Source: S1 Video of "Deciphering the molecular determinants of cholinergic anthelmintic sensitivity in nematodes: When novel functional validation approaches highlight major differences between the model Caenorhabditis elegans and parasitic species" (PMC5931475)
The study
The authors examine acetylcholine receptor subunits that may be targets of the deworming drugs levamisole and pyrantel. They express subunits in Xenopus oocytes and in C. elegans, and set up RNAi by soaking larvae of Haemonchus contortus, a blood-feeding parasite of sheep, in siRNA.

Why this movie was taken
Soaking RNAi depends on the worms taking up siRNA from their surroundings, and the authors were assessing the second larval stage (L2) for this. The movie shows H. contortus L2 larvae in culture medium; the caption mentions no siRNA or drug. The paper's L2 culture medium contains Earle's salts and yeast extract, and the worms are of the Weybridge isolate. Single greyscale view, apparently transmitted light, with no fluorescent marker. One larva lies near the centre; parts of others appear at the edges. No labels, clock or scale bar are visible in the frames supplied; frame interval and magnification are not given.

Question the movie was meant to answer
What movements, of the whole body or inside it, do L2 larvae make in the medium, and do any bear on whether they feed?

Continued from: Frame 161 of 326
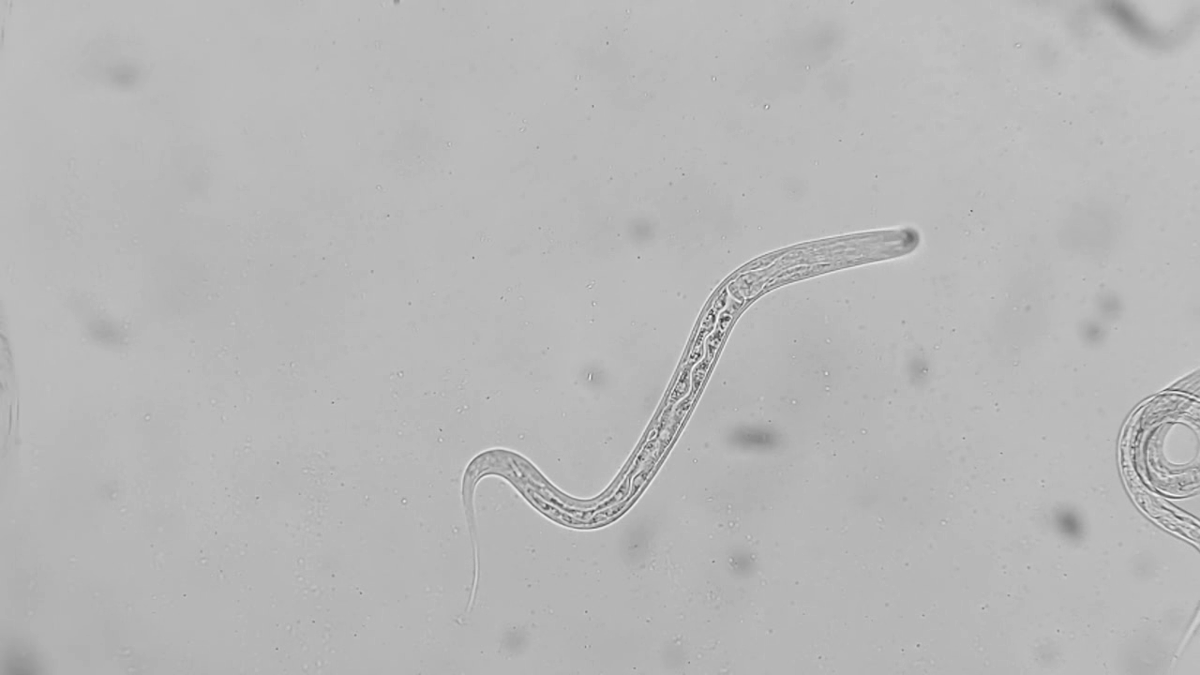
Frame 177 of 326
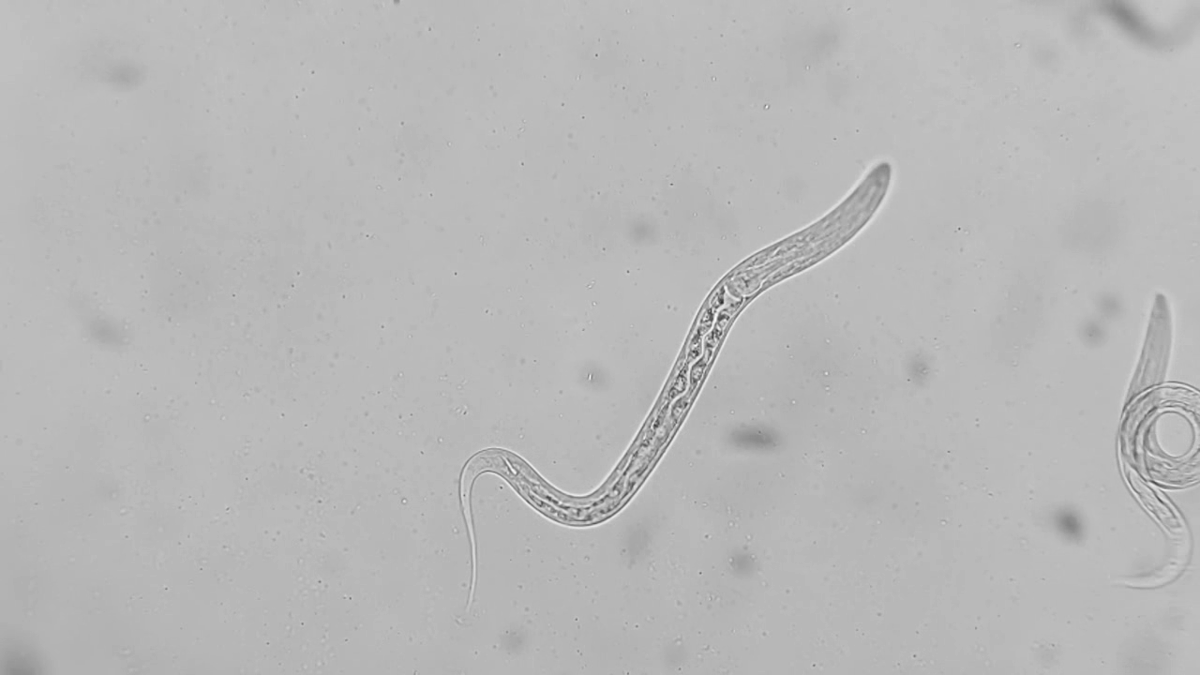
The central larva swings its head past straight into an opposite curve. The head first holds nearly steady, then the extreme tip turns outward, and the rest of the pharyngeal region follows as the tip's sharp hook softens into a broader arc. Outer muscle probably shortens nearest the mouth first and then further back. This bend does spread backward, but only as far as the neck: the trunk and tail keep their S-shape, so it is still searching rather than swimming.

The third larva keeps its loop almost unchanged, then quickly swings its clear, blunt head out beside it while its narrow hooked tail also comes into view. Mid-body muscle is probably holding the coil as the two ends move separately. The swimming neighbour's trunk briefly sweeps in and withdraws.

The central larva pumps at about frames 165, 171 and 176, the last as its head swings. The central mouth loses its dark spot just as the tip turns, again favouring tilt over ingested material, and no passage of contents is resolved.

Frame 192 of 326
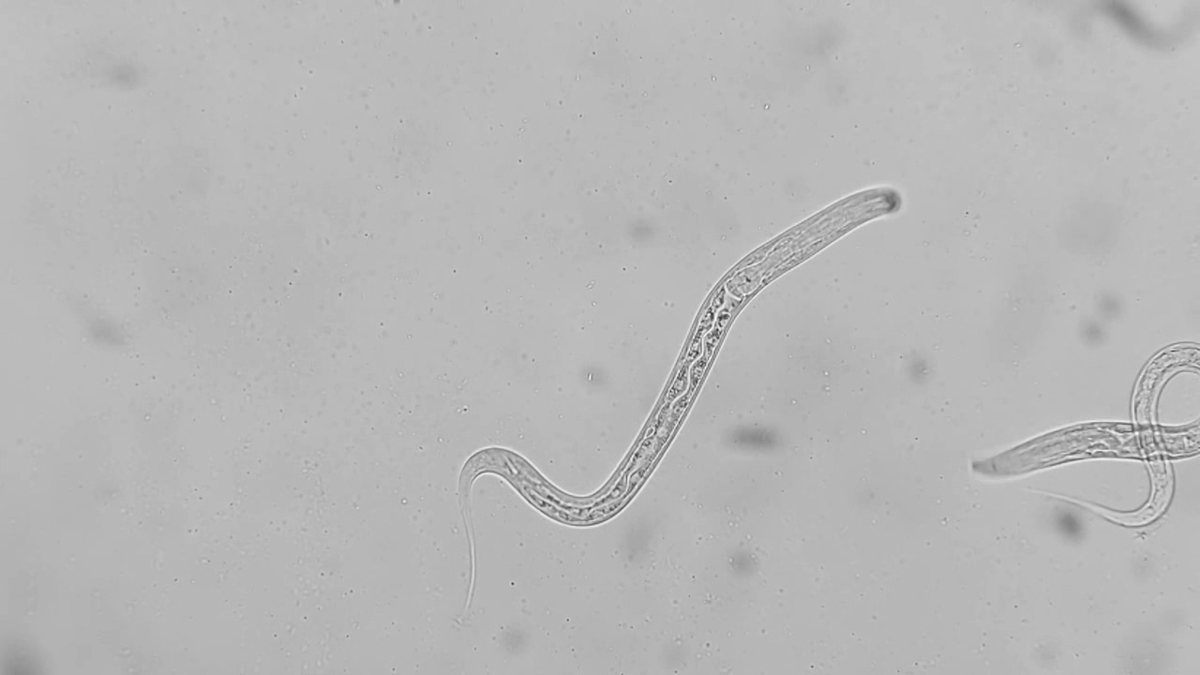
The third larva is uncoiling. Its overlapping turns open into one wide loop while the head swings through roughly a right angle and extends toward the central larva, and the tail curls the same way. The head blurs, pauses in sharp outline, then blurs again, so it moves in bursts. Muscle on the inner side of the coil has probably relaxed while outer muscle shortens, with elastic recoil helping. The earlier tight coil was therefore a reversible posture rather than a fixed contraction.

The central larva reverses its outward head curve: the pharyngeal region straightens first, then the tip bends slowly inward. Control has probably passed back to inner head muscle. The trunk and tail still hold their S-shape, so this remains searching. The swimming neighbour appears only briefly at the edge.

The central larva's bulb pumps at about frames 182 and 188, and between them the valve returns to the same compact form, so reversing the head does not stop the rhythm. The mouth darkens gradually as the tip turns inward, again tracking head angle. No passing contents are resolved.

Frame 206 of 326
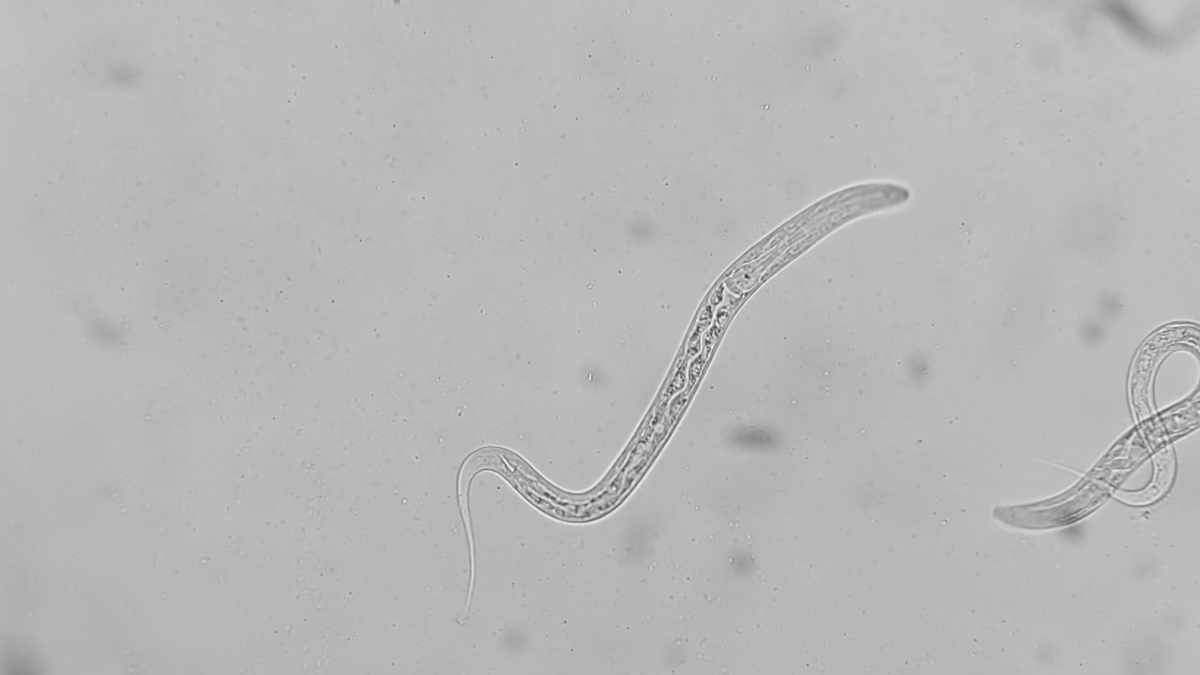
The third larva has stopped uncoiling and is drawing its loop in again. Its head first lifts slightly, then swings down in two bursts with a pause between, and its neck crosses its own tail. During the swing the tip points the opposite way from the neck before falling into line, so muscle nearest the mouth is probably driven separately here too. The loop narrows as the neck swings, suggesting that mid-body muscle on its inner side has shortened again.

The central larva slowly curls its head tip inward, then reopens it into a broad arc. The trunk and tail again hold their S-shape, so it is still searching. Its bulb valve spreads at about frames 194 and 200, so pumping continues.

Both mouths look dark while the tips are hooked and pale as they reopen, stronger evidence for tilt or focus than for ingested material. In the central hind gut near the tail bend, a short clear slit stays in place. It was faint from the start and has been distinct since about frame 100, so it is probably fixed lumen or rectum rather than contents arriving now, and no expelled material is seen. The third larva's pharyngeal lines come and go, but movement blurs them too much to call pumping.

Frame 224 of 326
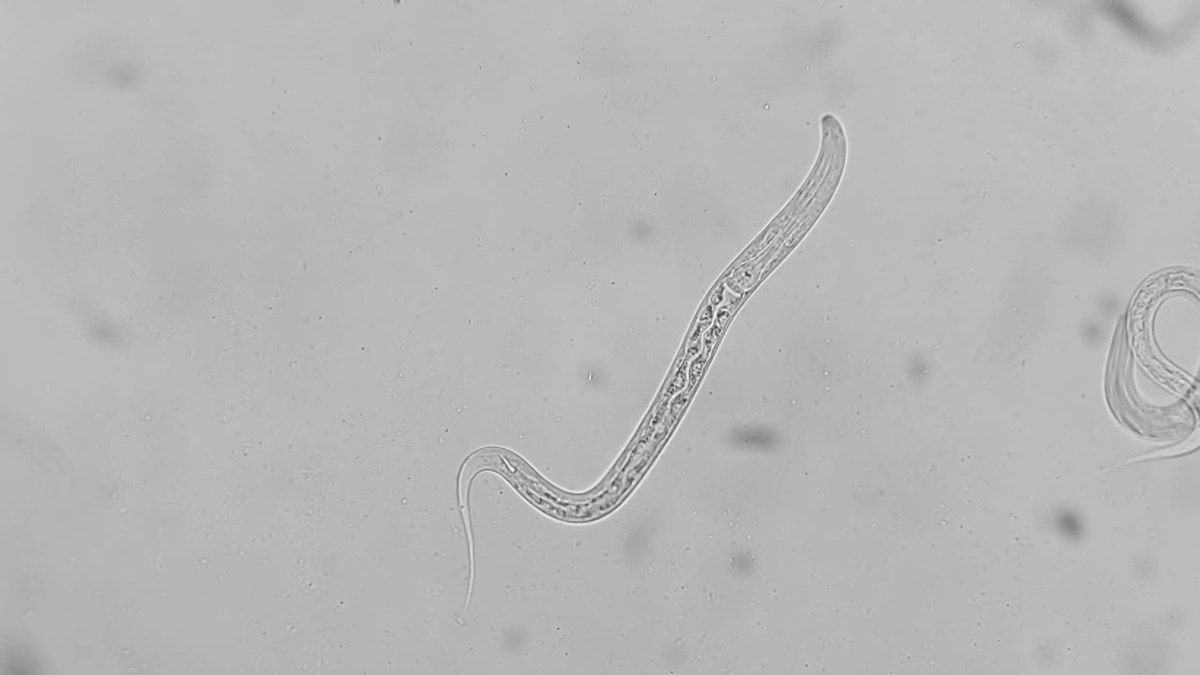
The central larva reverses its head bend completely. The pharyngeal region first straightens from its outward arc, then the tip turns the other way and the new curve deepens and spreads back along the pharynx. Muscle on one side has probably released as the opposing side took over, first near the mouth. The curve stops ahead of the intestine, so again the trunk and tail hold still.

The third larva curls its head around to lie beside its own loop. The tip makes a quick upward hook, pauses, then keeps rising steadily, while its fine tail swings the opposite way. The two ends are moving separately as the loop holds, which fits local muscle control. A narrow body end pokes in briefly at the far edge, probably the swimming neighbour still active.

The central bulb pumps at about frames 207, 214 and 220. Six to seven frames now separate the pumps, slightly slower than the five or so around frames 70–126, so drive to the pharynx may be falling. The clear slit in the central hind gut stays in place with no shape change, which fits fixed lumen or rectum better than passing contents. No swallowed or expelled material is seen.

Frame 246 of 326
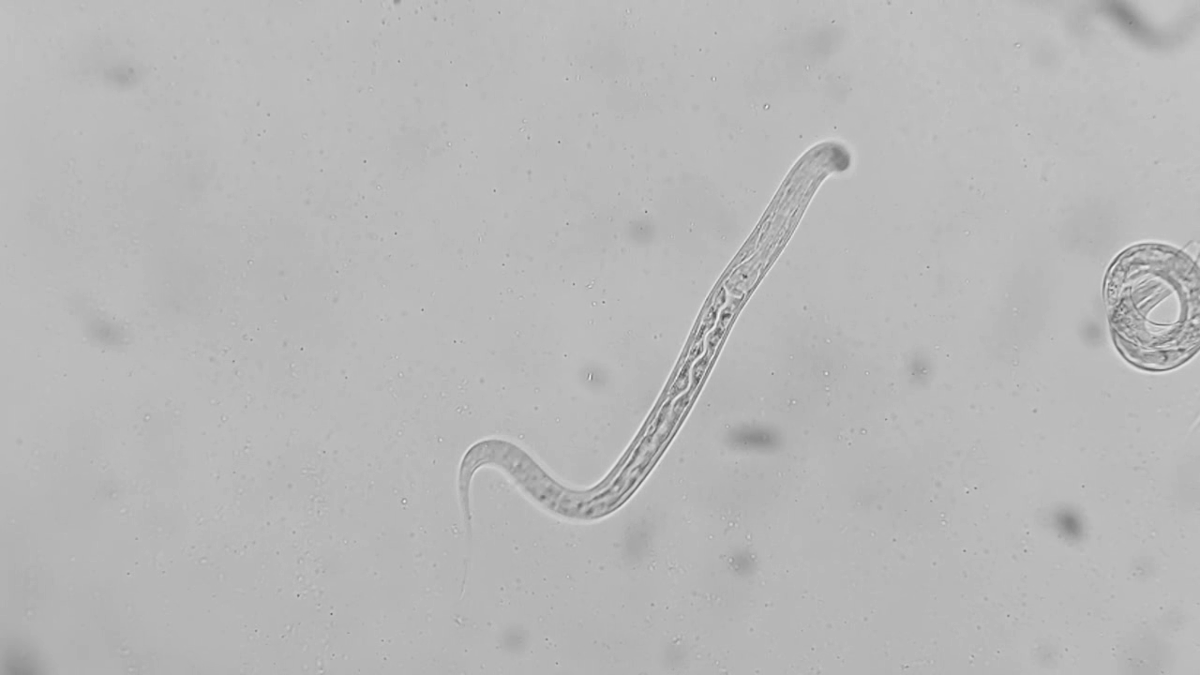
The central larva reverses its head bend again. The tip first curls further in the direction it had already taken, then the whole pharyngeal region straightens, pauses and finally hooks the other way, so opposing head muscles have probably exchanged roles. The tip is darkest around the straight pause, which corrects the idea that darkness simply follows hooking: the tip is more likely pitched out of plane and seen nearly end-on.

Pumping has slowed a little further: the valve spreads at about frames 227, 235 and 242, seven to eight frames apart. Excitation of the pharynx may be weaker here.

During the last hook, the trunk keeps its S-shape, but the hind gut blurs, the tail looks shorter and the clear slit disappears. A slight body roll or tail tilt explains all three better than expulsion, since nothing leaves the larva.

The third larva quickly winds its head across its own loop, tightening into overlapping turns while its tail draws away. It then holds the coil almost still before shifting it again, so coiling is a repeatable, held posture.

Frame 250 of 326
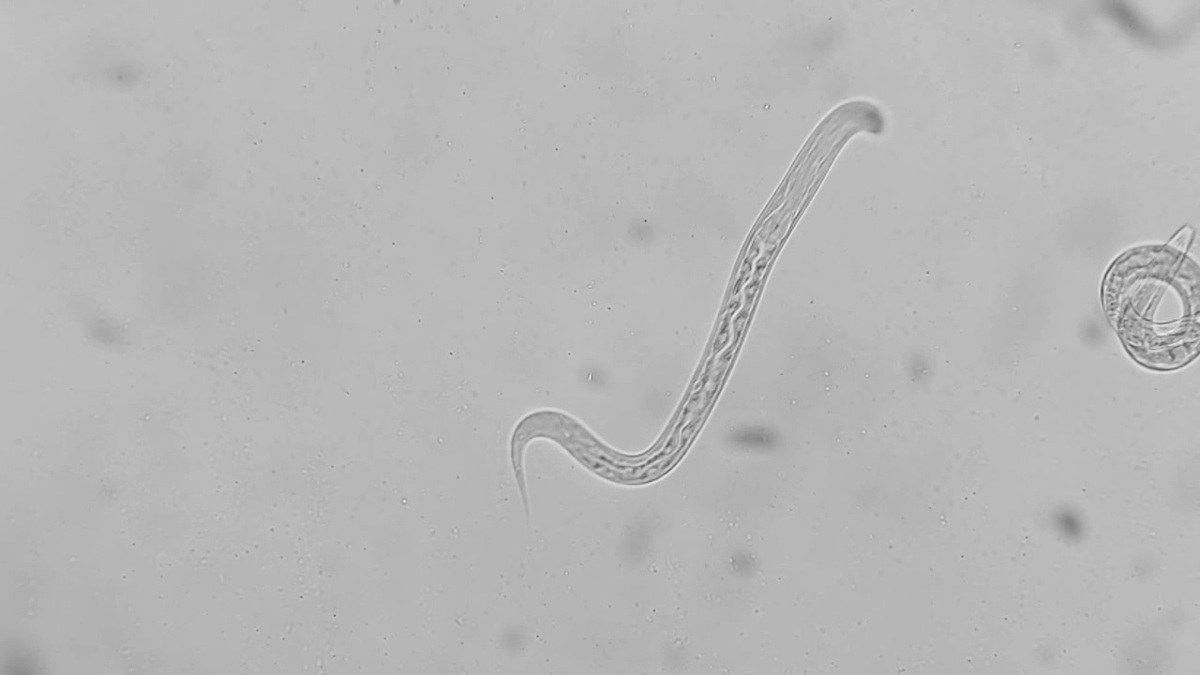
The central larva makes its first clear whole-body advance, moving headward by nearly two body widths, fastest at the start and then slowing. The tail bend travels further than the head as the body turns slightly. The S-shape moves with the larva and no bend visibly passes back along the trunk, so this does not look like ordinary undulatory swimming. At this size viscosity should stop a worm almost at once, so coasting is unlikely. A tail stroke out of the plane could have pushed it, since the tail fades during the fast phase and then returns. The tail tip had also lain beside one fixed speck since about frame 110, and that speck stays behind, so release of a weakly held tail, letting stored bend recoil, is another possibility. Local fluid flow is less likely, because the coiled neighbour stays in place.

The head hook opens slightly, then re-forms as a broader curve, so head bending continues during the advance.

The third larva holds its coil while a narrow, clear end with lengthwise lines slides across the loop and pokes out beside it. This is probably the head that wound across the loop earlier, and it again moves separately.

Streaking along the central gut appears and clears with the movement, fitting motion blur or defocus better than passing contents. The bulb is blurred too, so the pump rhythm cannot be followed here.

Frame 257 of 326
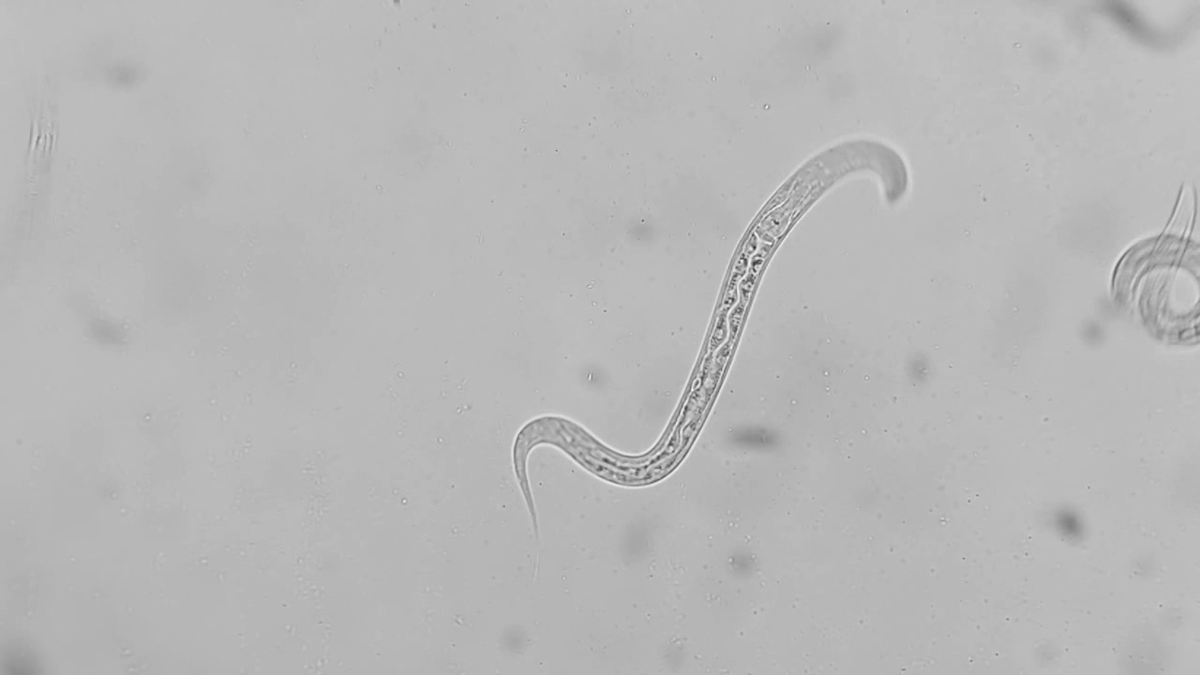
The central larva stops advancing and returns to head bending. Its hook deepens slowly, then faster near the end, and the curve spreads back through the pharyngeal region to about the front of the intestine. Muscle on the inner side has probably shortened progressively from the tip backward, reaching a little further than in most earlier nods. The rear bend stays almost in place and the S-shape persists, so no swimming wave develops. The tail looks longer again as its fine tip returns to focus.

The third larva at first holds its coil while its narrow, clear head end slides further out, showing lengthwise lines inside. The whole coil then jerks and blurs as that end lengthens and swings. The sudden shift suggests a burst of contraction ending the hold. A streaked body also sweeps in at the far edge, probably the swimmer.

The central gut's granules and zigzag lumen are sharp again, supporting defocus as the cause of the earlier streaking. The front pharynx blurs as it swings, but the bulb is sharp and its valve spreads and closes once at about frame 255, so pumping has resumed or continued through the advance.

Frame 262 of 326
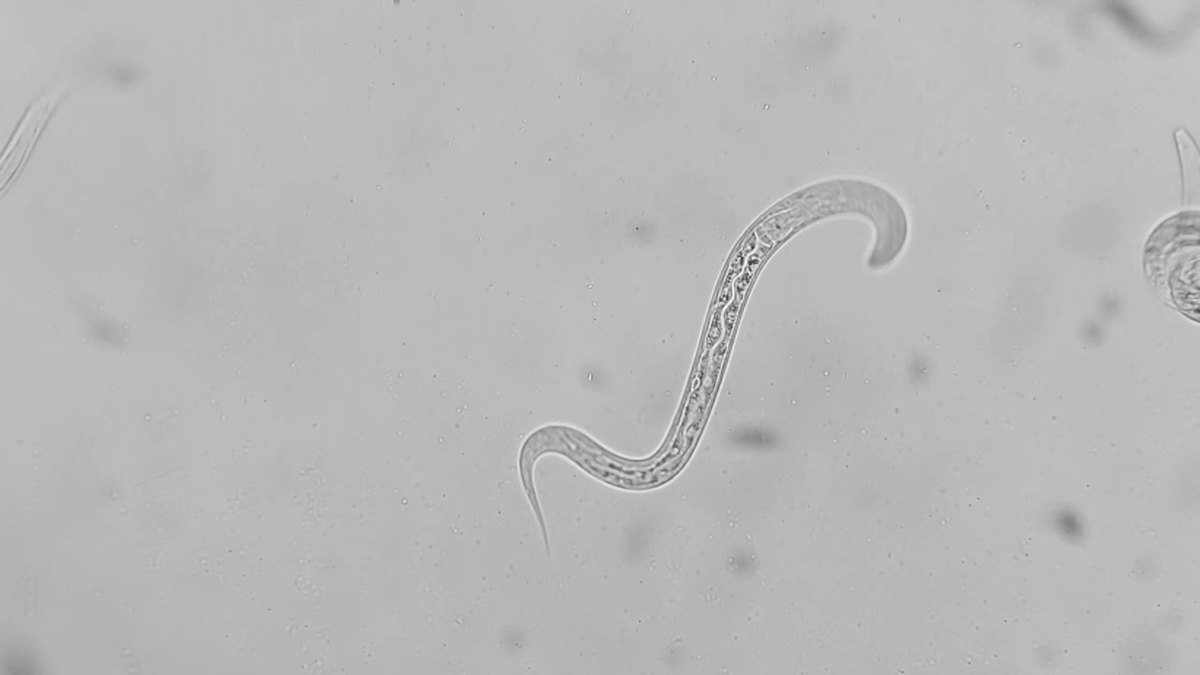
The central larva keeps deepening the same head bend, and the neck now joins in. The pharyngeal region curls steadily inward, with a larger last step, changing a tight terminal hook into a broad arc that reaches the front of the intestine. Inner-side muscle has probably shortened further back while the tip stays contracted. The trunk shifts only slightly and keeps its S-shape, so this is still a head-and-neck bend. The fine tail tip fades from view, probably by tilting out of focus.

The third larva draws its coil toward the edge while its blunt head end stays extended and turns more upright, so head and coil are again controlled separately. The far-edge body slows from a blur into a narrow, tapered end, then edges back.

The central bulb pumps at about frame 261, six frames after the last clear pump. A pale lengthwise line in the front pharynx appears with it and fades as the valve closes, so the line probably marks the lumen opening, though the head's swing also changes its focus. The gut lumen keeps its course.

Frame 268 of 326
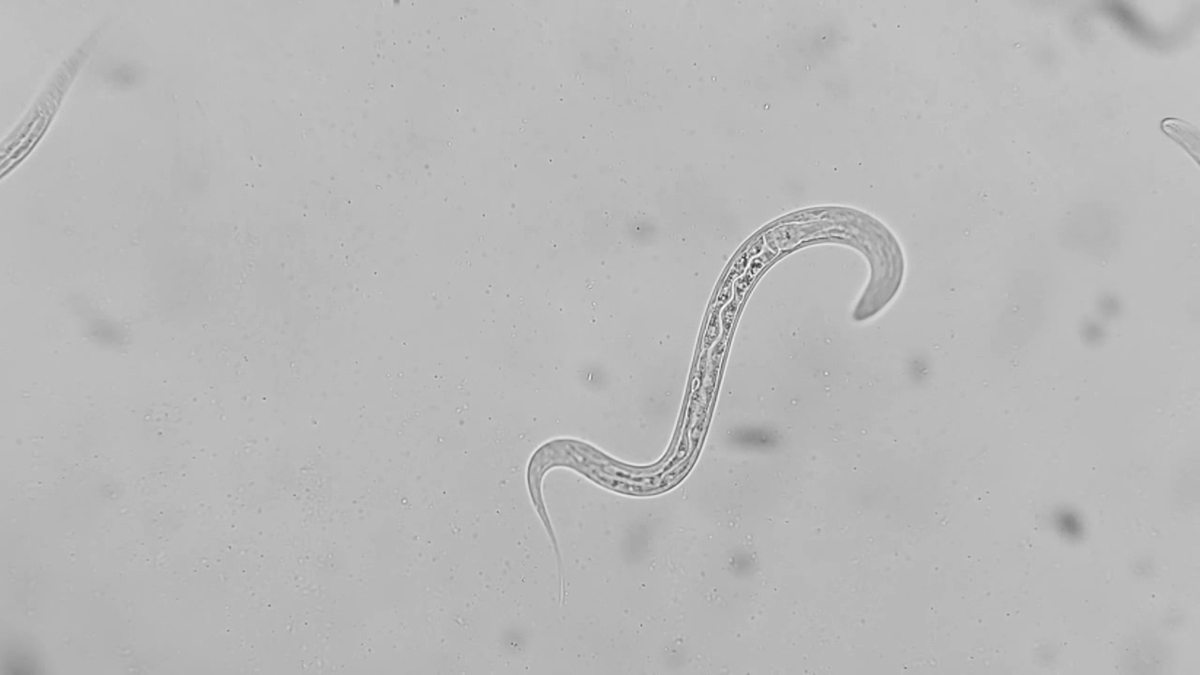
The central larva passes its head bend further back: the tight terminal hook opens into a broad arc, with the strongest curve now along the pharynx and just reaching the front of the intestine. Inner-side muscle has probably shortened further back while the tip eases. The arch sinks more than the trunk and tail, which slip only slightly tailward in their S-shape, so the bend still does not become a swimming wave. The fine tail tip returns to view, supporting tilt as the reason it faded.

The third larva pulls its coil out of view, fastest midway as it blurs, while its clear, smoothly rounded head stays behind and then leans toward the central larva. The far-edge body sweeps in a thread-like tail, then swings it more upright, exposing granular intestine, so it is still bending actively.

The central pharynx sharpens steadily, but the bulb's valve stays compact in every frame. A pump was due near frame 267, so the larva appears to pause its pumping as this deep bend settles. Whether the pause is linked to the bend cannot be told from one instance. No passing contents are resolved.

